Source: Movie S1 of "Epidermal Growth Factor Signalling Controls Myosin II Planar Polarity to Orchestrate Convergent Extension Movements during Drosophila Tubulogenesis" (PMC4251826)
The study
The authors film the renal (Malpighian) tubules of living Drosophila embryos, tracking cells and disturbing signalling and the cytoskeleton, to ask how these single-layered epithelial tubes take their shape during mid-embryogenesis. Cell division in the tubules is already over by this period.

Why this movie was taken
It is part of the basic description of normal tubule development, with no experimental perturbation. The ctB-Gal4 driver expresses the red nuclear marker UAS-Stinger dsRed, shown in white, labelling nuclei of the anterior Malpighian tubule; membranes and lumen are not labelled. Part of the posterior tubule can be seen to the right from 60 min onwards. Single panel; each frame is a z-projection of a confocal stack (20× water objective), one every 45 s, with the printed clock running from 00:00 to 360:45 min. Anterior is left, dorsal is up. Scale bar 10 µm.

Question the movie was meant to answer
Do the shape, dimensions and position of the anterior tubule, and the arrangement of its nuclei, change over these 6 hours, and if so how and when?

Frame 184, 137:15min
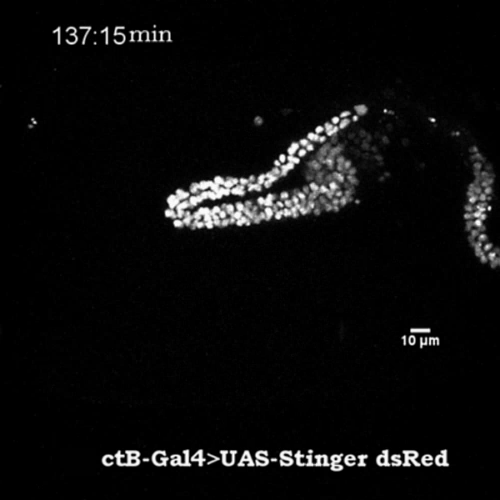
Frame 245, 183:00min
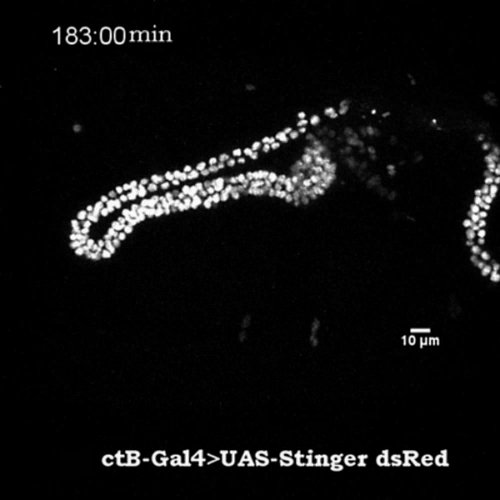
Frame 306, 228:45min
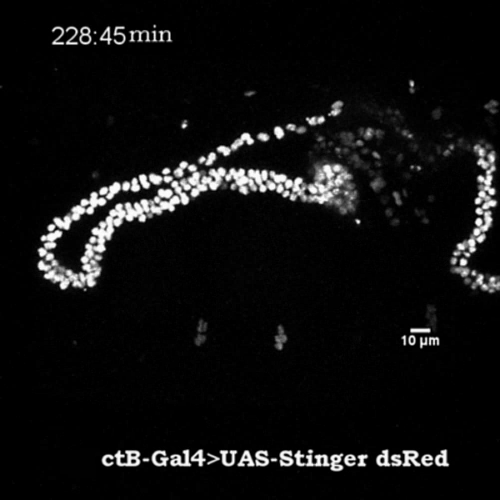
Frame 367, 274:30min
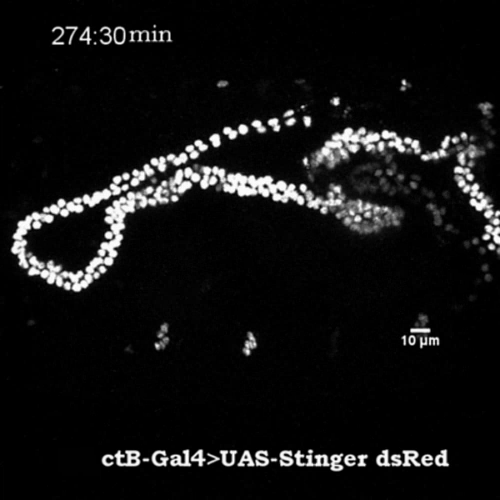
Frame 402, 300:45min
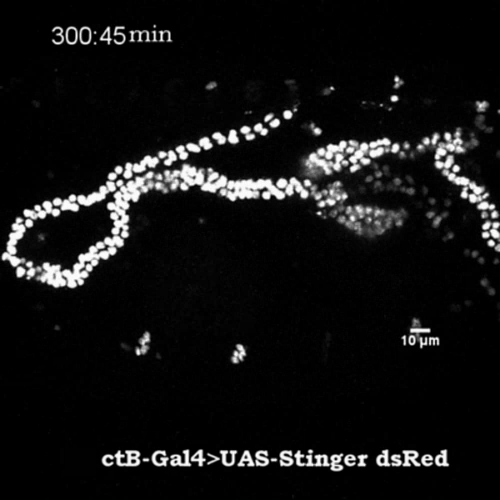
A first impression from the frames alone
The bend stops gaining ground on the body landmarks at about 183 min and then appears parked, although it keeps moving forward in the image. Seen in frames: measured by eye on the contact sheets (10 µm bar about 15 px), the bend gains steadily on the more posterior ventral cluster until about 183 min. From then to about 274 min the anterior-posterior gap stays nearly constant, within a few µm, while both move forward by about 30 µm. Against the more anterior cluster the bend even slips back by roughly 10 µm. My notes credited some of the forward travel at 183-229 min to the tubule and called only later travel carriage. Inference: active anterior advance may end abruptly, at about the time of the ventral turn, as if the loop had reached an address or an obstacle. The clusters are unidentified and lie at another depth, so they are an imperfect reference.

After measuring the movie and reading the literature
Kidney tubule bend stops gaining on body wall
In one normal fly embryo, the bend leading a growing kidney tubule forward stops gaining on labelled cells in the flank after about three hours, as it turns towards the belly and while the tubule keeps lengthening; whether the flank then carries it is not known.

What could not be tested comes first: there is no second wild-type movie, no depth, and no view of the midgut or tip anchor. Every mechanism below is inferred.

The anterior renal tubule grows forward as a hairpin led by its bend. In the wild-type movie the first reader saw the bend stop gaining on two flank clusters at about 183 min. Tracking confirms it. The bend gains 0.77 µm/min on the posterior cluster before a break at 177 min and -0.04 µm/min after; over the next 90 min the gap changes by 2 µm while the bend travels 30 µm in the image. Against the anterior cluster it slips back 11 µm. Four thresholds and two definitions of the front give the same break.

Two parts of the reading need narrowing. The stop is not abrupt: windowed speeds fall from 1.10 through 0.58 and 0.15 to zero over some 40-50 min. And 'parked' depends on the landmark. The flank moves forward more than the back, and the bend still gains 16-26 µm on two dorsal landmarks after 183 min.

Growth does not end. Hand traces rise from 309 to 389 µm during the parked interval, and the bend drops about 25 µm ventrally around the break. Advance is redirected while length continues.

Loss of gain on flank clusters is seen in 3 of 3 embryos; a constant gap in 2 of 3. In the EGFRact embryo (S7), two lateral clusters show breaks at 217-224 min and then change by only 2-3 µm, but two other landmarks still lose 13 and 26 µm. In the EGFR-DN embryo (S5), read by eye late in the movie, the flank moves forward about 12 µm past a nearly still bend. So carriage by the flank is not general. A test for coupling, using small fluctuations in the wild type, was inconclusive.

Published work explains the main course. Bunt 2010 describes the kink being guided forward past the midgut and then dipping ventrally. Weavers and Skaer 2013 show that tethers at tip and base limit forward and ventral movement, with the kink ending in T3 in wild type but in A2 when tip cells are doubled or guidance is lost. That favours a balance of forces over a fixed address, although this movie cannot decide. The source shows stills and a length curve but, in what I read and viewed, no bend position over time.

What remains new is modest: timing and speeds for the end of forward gain in one wild-type embryo, and a caution that image position overstates the tubule's own advance relative to the flank.

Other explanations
1. Landmark sliding: the flank moves forward past an internal bend that is still slowly advancing (about 25%). For: the flank moves much further than the back (frames 245-367, C2 about -67 px, D1 about -27 px); dorsal landmarks in S1 and K3, K4 in S7 still lose ground to the bend; in S5 the flank moves forward past a still bend. Against: it does not explain the slowing in the raw image and against every landmark. It affects completeness, not existence, of the slowdown.
2. Fixed segmental address (about 5%). For: published wild-type kink ends in T3. Against: the bend slips back on C1; the published position shifts to A2 with an extra tip cell or lost guidance. Segments cannot be assigned here.
3. Physical coupling to the flank (about 5%). For: matching mean speeds in S1 and S7. Against: S5; and small fluctuations of bend and clusters do not correlate reliably.
4. Obstacle or tether: not separable from the best explanation in these movies; tethering is the published mechanism.
5. End of elongation: rejected; traced length rises about 26% from 183 to 274.5 min.
6. Artefact (drift, clipping, front definition): relative positions cancel drift; clipping starts at about frame 390; thresholds and front definition do not move the break.

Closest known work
Nearest: PMC2941037 (Bunt 2010; opened, keyword passages). Same: the kink leads forward past the midgut under Dpp guidance, then dips ventrally to an invariant position. Differs: no landmark-relative speed or timed stop in the passages read.
PMC3898071 (Weavers and Skaer 2013; opened, keyword passages). Same: tethers at tip and base limit forward and ventral movement; kink ends in T3, stalls in A2 when tip cells are doubled or guidance is lost. Differs: positions at set stages by segment; no time course of bend against body wall found.
PMC4251826 (source, opened): same movie and a length curve, no positional analysis.
Left as new: only the timing, the speeds, and the point that much of the later image advance disappears against flank landmarks. Other searches gave nothing closer.

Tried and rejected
'Sharp' or abrupt stop: withdrawn; windowed speeds show slowing over 40-50 min.
Coupling of bend and flank: a first correlation of 0.75-0.78 was inflated by filter edges; with edges trimmed it ranges from -0.14 to 0.59 by window, and only C1 with the longest window exceeds shifted controls, although C1 and C2 correlate with each other at 0.44-0.59. Not accepted.
S5 automatic bend and cluster tracks jumped and were discarded; by eye on a check, frames 350-470, the brighter flank cells move from x about 183 to 136 px while the bend moves from about 38 to 34 (about 12 against 1 µm at about 40 px per 10 µm), with one reversal near frame 455.
Automatic tip tracking and C4 failed. S7 K3 stuck after about frame 390 and was refitted to frame 380; S7's dorsal spot was faint and unreliable (gap still rising, break 289 min).
Backward slip in segment units: needs extrapolation beyond two clusters, not used.

